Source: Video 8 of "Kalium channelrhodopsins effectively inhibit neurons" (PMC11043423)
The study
The authors test kalium channelrhodopsins (KCRs), light-gated channels that conduct potassium, in neurons of Drosophila, C. elegans and zebrafish, and compare them with ACR1, a light-gated chloride channel.

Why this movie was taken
It is one of three example worm recordings, one per opsin line. A single C. elegans expressing KCR1-ET (KCR1 with added membrane-trafficking signals) in all neurons (snt-1 promoter), kept on 2 mM all-trans-retinal (the cofactor the channel needs), is free to move in a 5 × 5 mm arena on agar. It is filmed under infrared light at 30 frames per second. The stated schedule is 10 s infrared only, 10 s with added green light (530 nm, 75 µW/mm²), then 40 s infrared only. The camera has an 850 nm longpass filter, so the green light may not be visible. No clock is printed in the frames supplied, and the file's playback rate is not stated. The coloured dots are ten DeepLabCut tracking points along the body, not fluorescence; which colour marks the head is not stated.

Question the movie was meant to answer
How does the worm move before, during and after green light, and does its movement differ between these periods?

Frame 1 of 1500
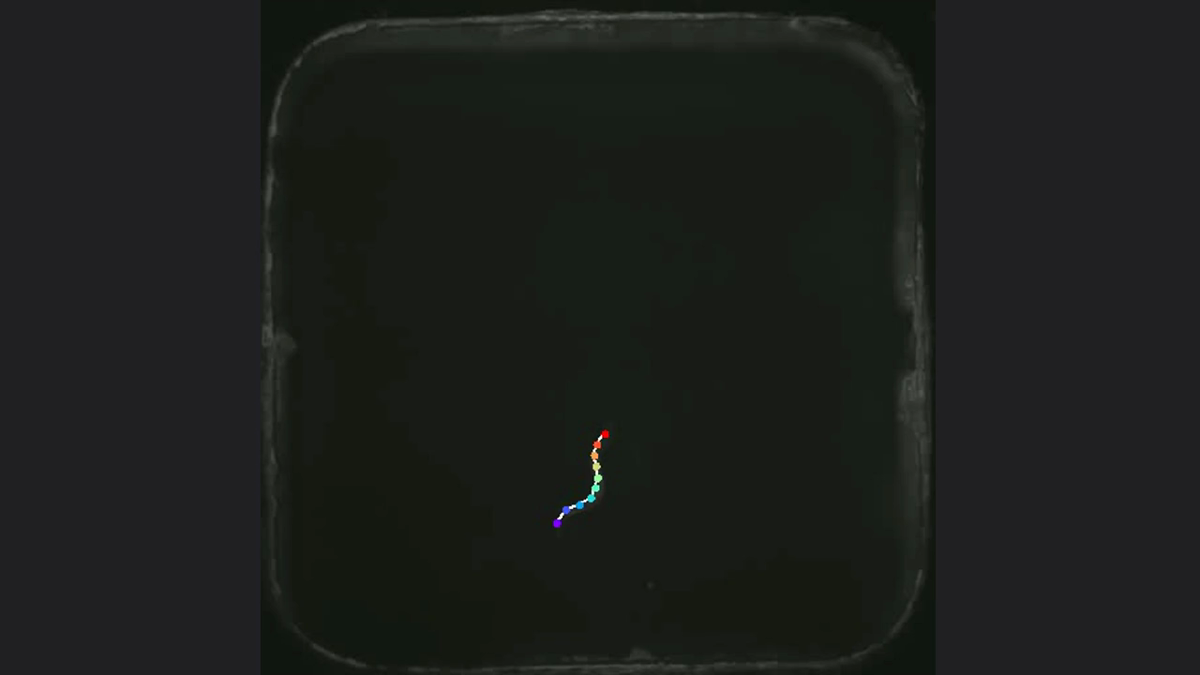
The worm crawls because its motor circuit keeps bends travelling along the body. From other work, cholinergic motor neurons contract muscle on one side while GABAergic neurons relax the opposite side; stretch feedback passes each bend along, and premotor interneurons select forward or backward travel. Many of these neurons signal with graded voltage, so transmitter release follows membrane potential continuously.

Here every neuron should carry KCR1-ET, while body-wall muscle should not, and the supplied retinal makes the channel light-sensitive. Green light should open a potassium path, letting potassium leave, holding neurons near the potassium reversal potential and cutting transmitter release. If that silencing is strong enough, muscle would lose its patterned drive and the bending wave should falter; the dark period after it tests whether the circuit recovers.

By the schedule, the worm starts under infrared alone, which should not open KCR1. Its body, roughly 0.9 mm along the tracked points and so near adult size, lies in open agar away from the walls, with shallow bends alternating from side to side. That posture fits a working motor circuit with muscle contracting on opposite sides at different body levels, but one frame cannot show whether the worm is moving or which end is the head.

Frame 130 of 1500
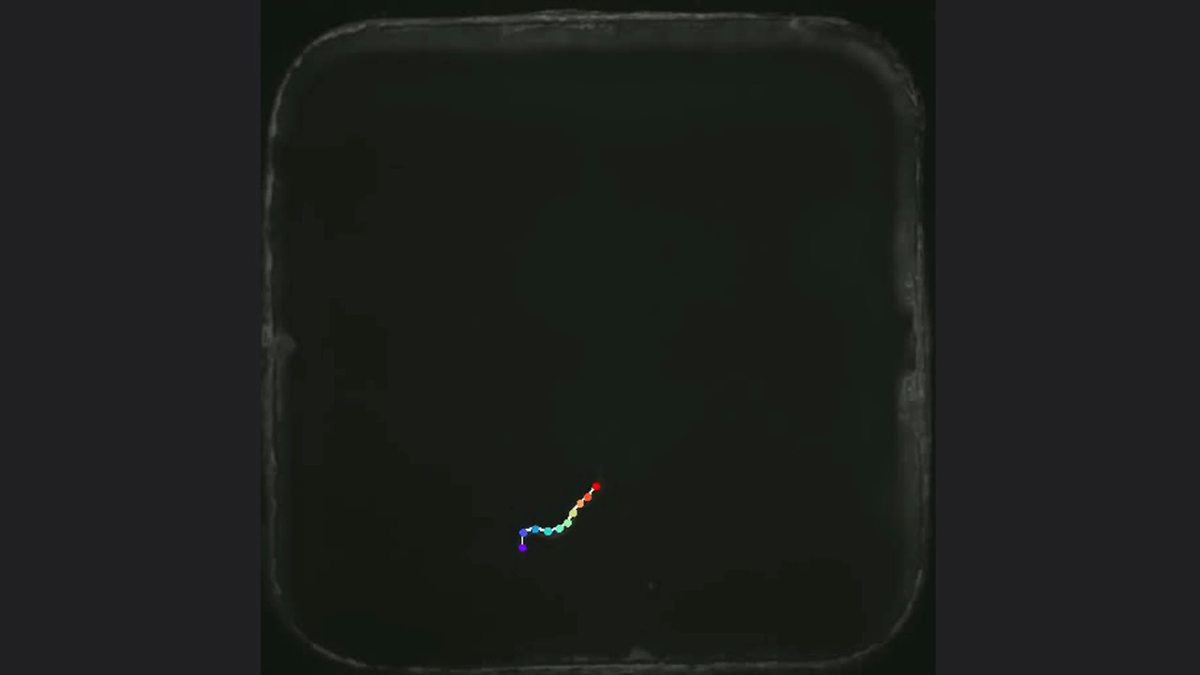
The motor circuit is driving sustained crawling before the expected green light, so this serves as the worm's baseline. A mid-body bend passes along to the trailing end while staying almost fixed on the agar, and the body slides through it by roughly half a body length. That is what a travelling wave with little slip looks like: muscle contraction moves from segment to segment at about the speed of advance, probably through motor neuron activity coupled to stretch feedback.

New bends form at the leading end, which swings sharply to one side and then to the other. This end is probably the head, since in other work head motor neurons start forward waves and also drive such sweeps. Sustained reversal remains possible, because its waves also travel opposite to the direction of movement. Whatever KCR1-ET does in darkness, it has not abolished patterned neuronal output here. A small effect on speed could only be judged against a control worm.

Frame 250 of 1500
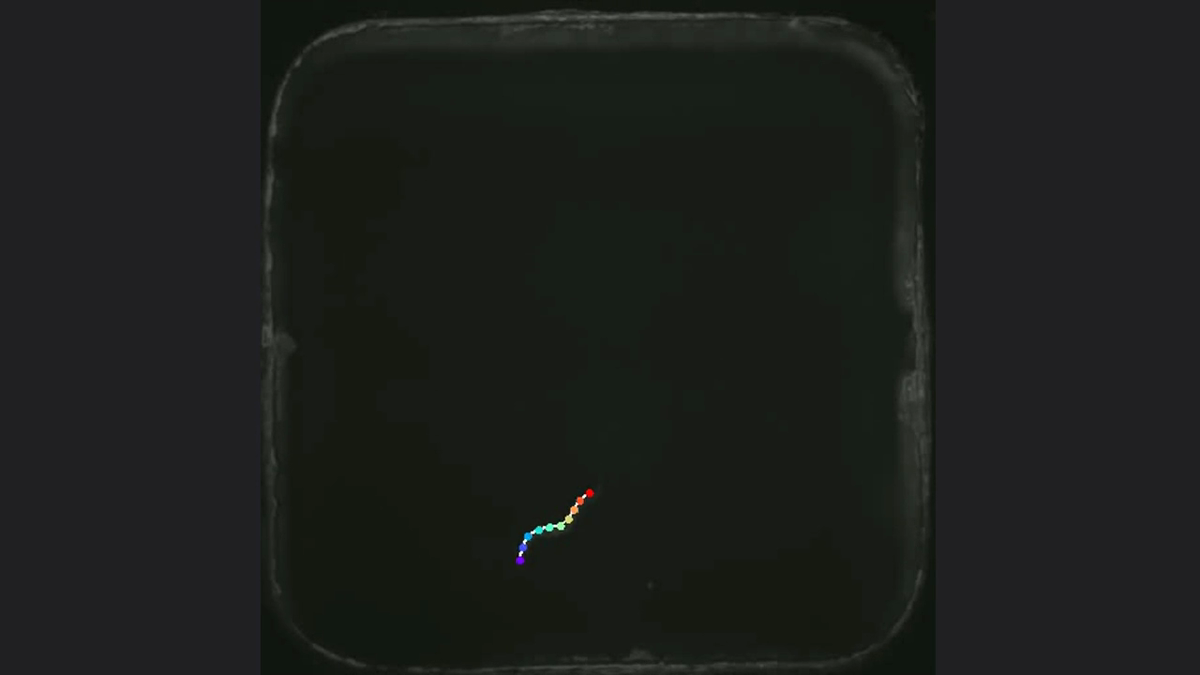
The worm has almost stopped advancing while its head-end circuit stays weakly active. The body still slides forward for the first second or so, but from about frame 150 the trailing end and mid-body bend hardly move, and net progress is only about 7% of body length, compared with half before. The leading end never swings across to the other side in this interval. Its bend instead relaxes by about 20° and then deepens again over some 3 s, and this change does not travel down the body.

This is probably a spontaneous pause. In other work, head motor neurons can generate sweeps while premotor drive to the ventral-cord motor neurons falls. The held bends fit continuing muscle tone or a relaxed body resting in its track.

KCR1-ET activation is a poor explanation unless the light came early: whether the file covers 60 s or runs at 30 frames per second, light is expected at frame 250 or 300, after this slowing began. The baseline is therefore less steady than I described, and a slow worm during light would not by itself show silencing. Even loss of head sweeps would be judged against only one small pre-light sweep.

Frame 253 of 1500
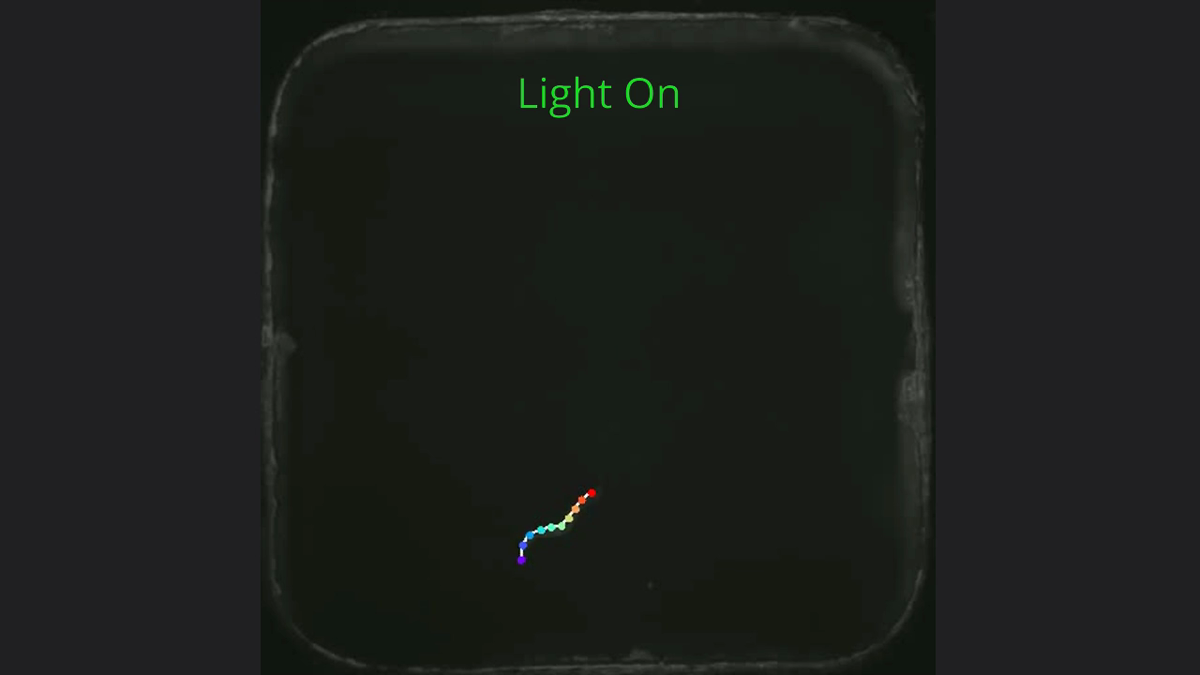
KCR1-ET should now be opening throughout the nervous system, because the "Light On" label appears within this interval, but the worm shows no clear response yet. It keeps the same held bends, and its slight shift is no larger than tracking jitter. The onset, at about frame 250, fits a 60 s file played at about 25 frames per second, so this interval lasts only about a tenth of a second. It also means the earlier slowing preceded the light, which supports a spontaneous pause rather than opsin silencing.

In other work, KCR1 opens within milliseconds, so potassium current probably already flows, hyperpolarizing neurons or shunting their excitatory inputs. Lower transmitter release must then alter muscle tension, and one head sweep takes longer than this interval. Because travel had already nearly stopped, the more telling test is whether the head sweeps, still active before light, now cease too.

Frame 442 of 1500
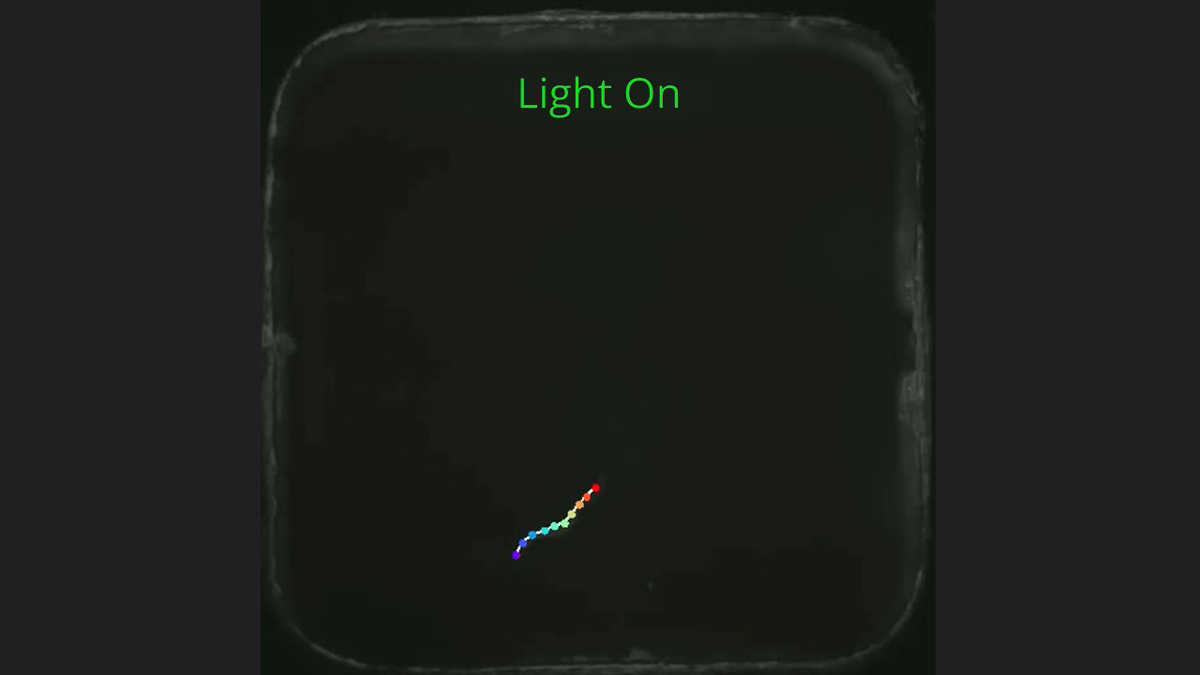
KEEP1

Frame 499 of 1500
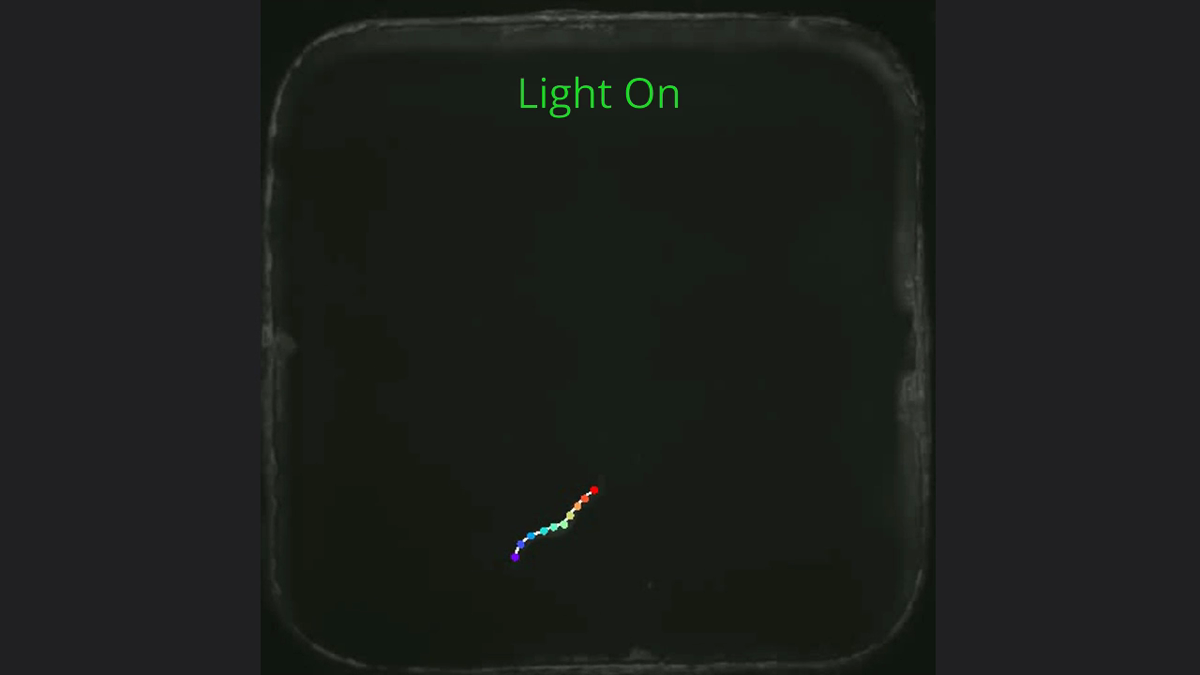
The motor circuit stays silent to the end of the light period, with no sign of escaping KCR1-ET's effect. Over these last 2.3 s or so the worm neither sweeps an end nor passes a bend along its body; every tracked point shifts by no more than about 2% of body length, and the bends keep their shape. The previous note wrongly called the first 6 s of stillness the rest of the light period: the light was still on, and the hold has now lasted about 8.5 s.

Such a steady hold suggests that enough potassium current persists to keep transmitter release below what movement needs, even if some channels desensitize, as KCR1 does in other work. Body-wall muscle should lack the opsin and can fire its own action potentials, but without patterned neuronal input it produces no visible wave. Light should end about now, so recovery becomes the next test of opsin silencing against a long spontaneous pause.

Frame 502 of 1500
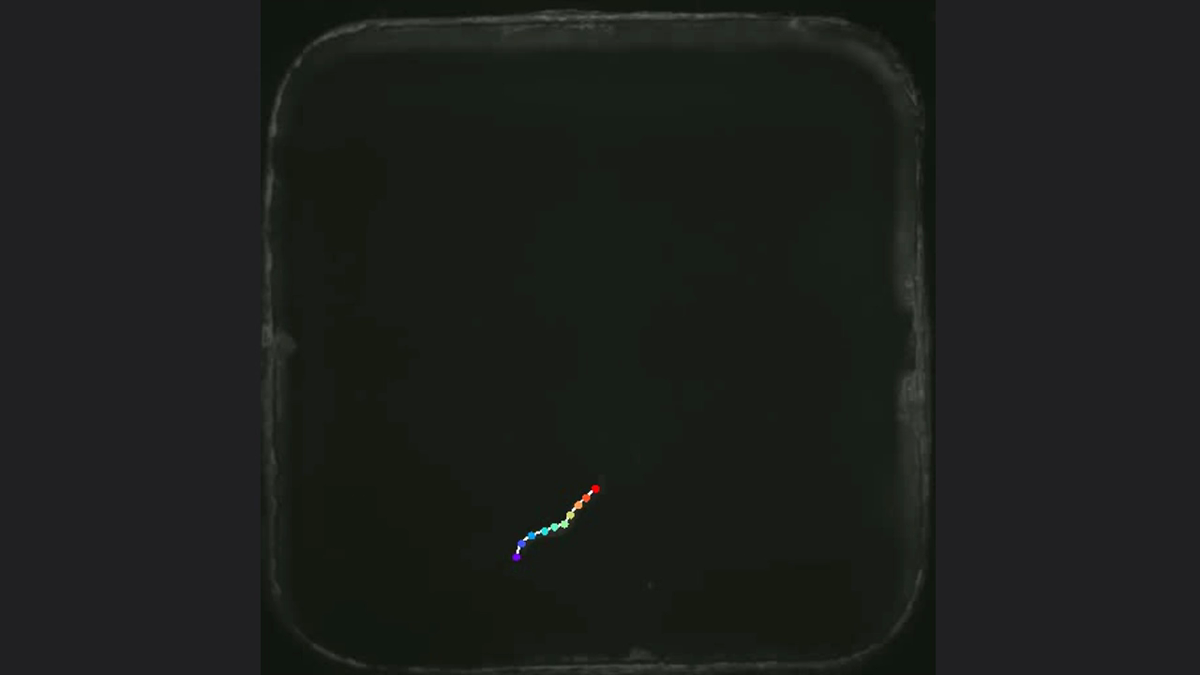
The nervous system has just been released from green light, but the worm has not yet responded. The "Light On" label disappears at about frame 500, roughly 250 frames after it appeared. That matches a 10 s pulse at 25 frames per second, so the worm has been in darkness for only about a tenth of a second. It keeps the same shallow bends, and its tracked points shift by no more than earlier jitter.

In other work, KCR1 closes within tens of milliseconds once light ends, so most of the potassium current has probably already stopped. Neurons must then depolarize, resume transmitter release and rebuild a coordinated rhythm before muscle can bend the body, so stillness here does not show lasting silencing. If head sweeps return within the next few seconds, that would tie the long hold to KCR1-ET; continued stillness would suggest slow circuit recovery or a spontaneous quiescent state.

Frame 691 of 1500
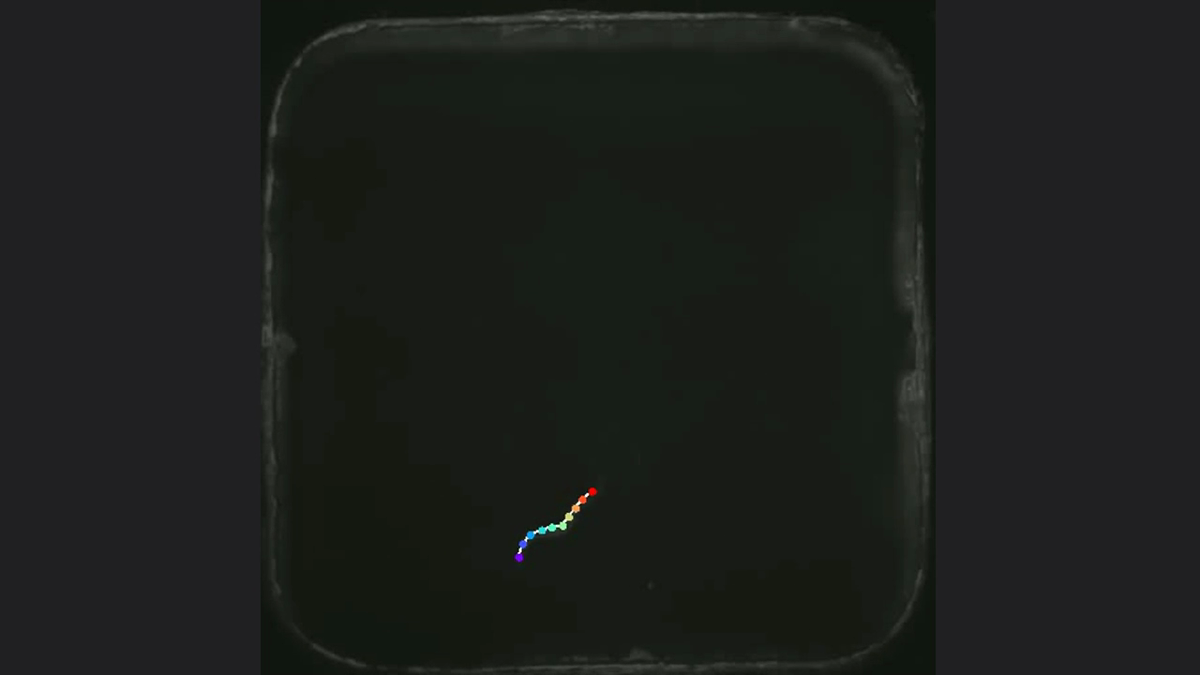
The worm's nervous system is regaining output, first as local bending at one end. Between about 1.3 and 2.6 s after light-off, the tip at the more sharply curved end swings outward, then by about 6 s swings back into its bend, moving nearly a tenth of body length. This end is probably the head, and head motor neurons are again contracting muscle on alternating sides. KCR1 closure should take far less than a second, so the delay probably reflects neurons repolarizing to their working range and the circuit rebuilding its rhythm.

The sweep's return soon after darkness supports reversible silencing by KCR1-ET over a pause that happened to span the light, though one trial cannot settle it.

The rest of the body still holds its bends, sliding only about 3% of its length toward the sweeping end, with no wave passing along. Forward drive to the ventral-cord motor neurons therefore probably remains low. Because the worm was already paused before light, this lack of travel need not be an opsin after-effect.

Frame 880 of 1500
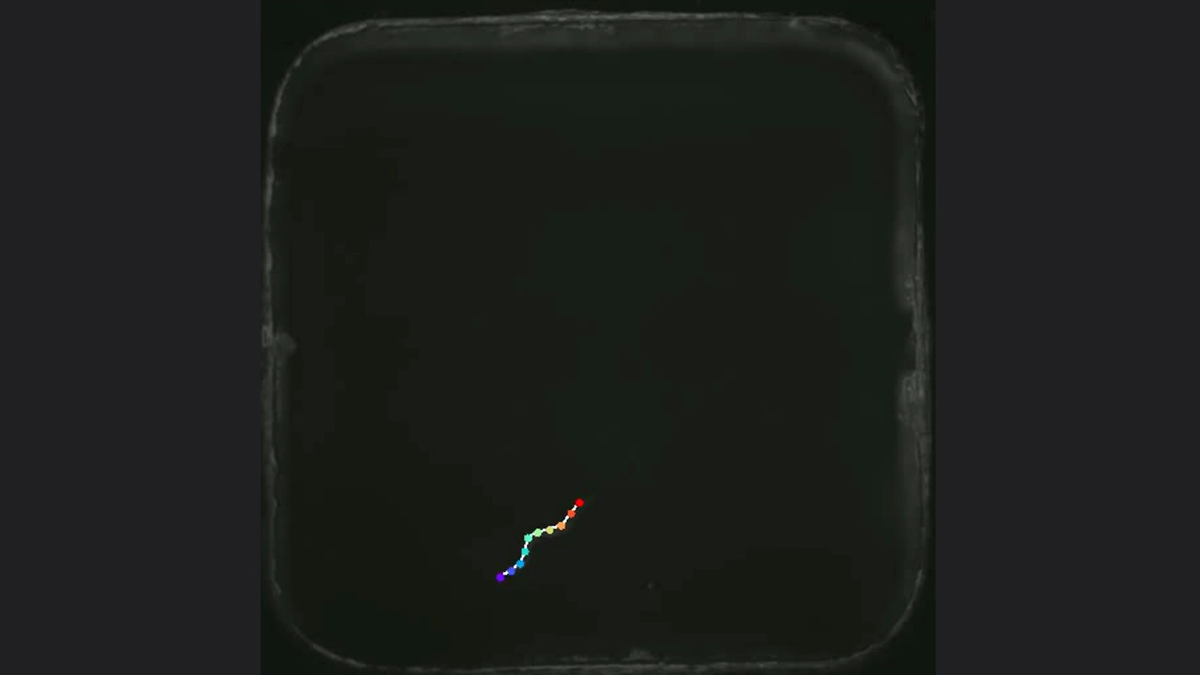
The motor circuit is now passing bends backward again, so the worm is crawling instead of only sweeping its head. From about 8 to 11 s after light-off the leading end swings out, back, and then further into its bend, while the trailing end barely moves. The body then slides about 15% of its length toward that end, mostly between 11 and 14 s. The two main bends stay almost fixed on the agar as the body moves through them, shifting a point or two toward the tail.

Premotor drive to the ventral-cord motor neurons has probably risen enough for stretch feedback to carry head bends backward. The same end sweeping during stillness and leading during travel strengthens its identification as the head.

Travel is slower than at baseline, less than half the earlier pace. This could be incomplete circuit recovery, or a spontaneous pause ending gradually; since travel stopped before the light, its late return is weaker evidence for KCR1-ET reversal than the earlier return of sweeps.

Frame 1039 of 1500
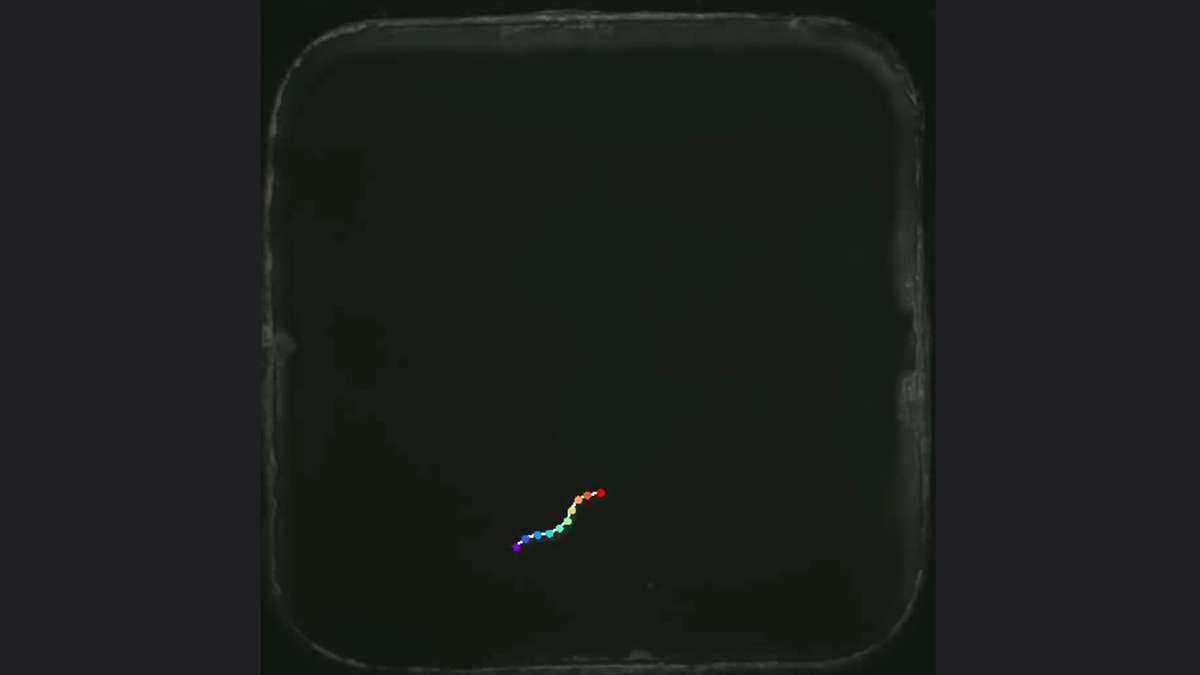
The motor circuit has reversed the direction of its travelling wave, and now drives the worm faster than at any sampled time since the light. Until about 18 s after light-off the presumed head sweeps while the body follows it by only about a tenth of its length, its bends flattening into a broad arc. The worm nearly stops, then backs along its track, regaining by about 20.5 s almost its posture at the start of this interval. In the next second it moves roughly a quarter of its length tail-first, as a new bend forms at the tail and the mid-body bend shifts about three points headward.

In other work, AVA interneurons drive reversals through A-type motor neurons, so this pathway has probably taken over from forward drive. The speed suggests that neurons and muscle can again work strongly, making lasting weakness a poorer explanation for the slow forward travel. The long delay favours a spontaneous reversal over direct rebound from KCR1-ET. If the head assignment is wrong, this is instead renewed forward crawling.

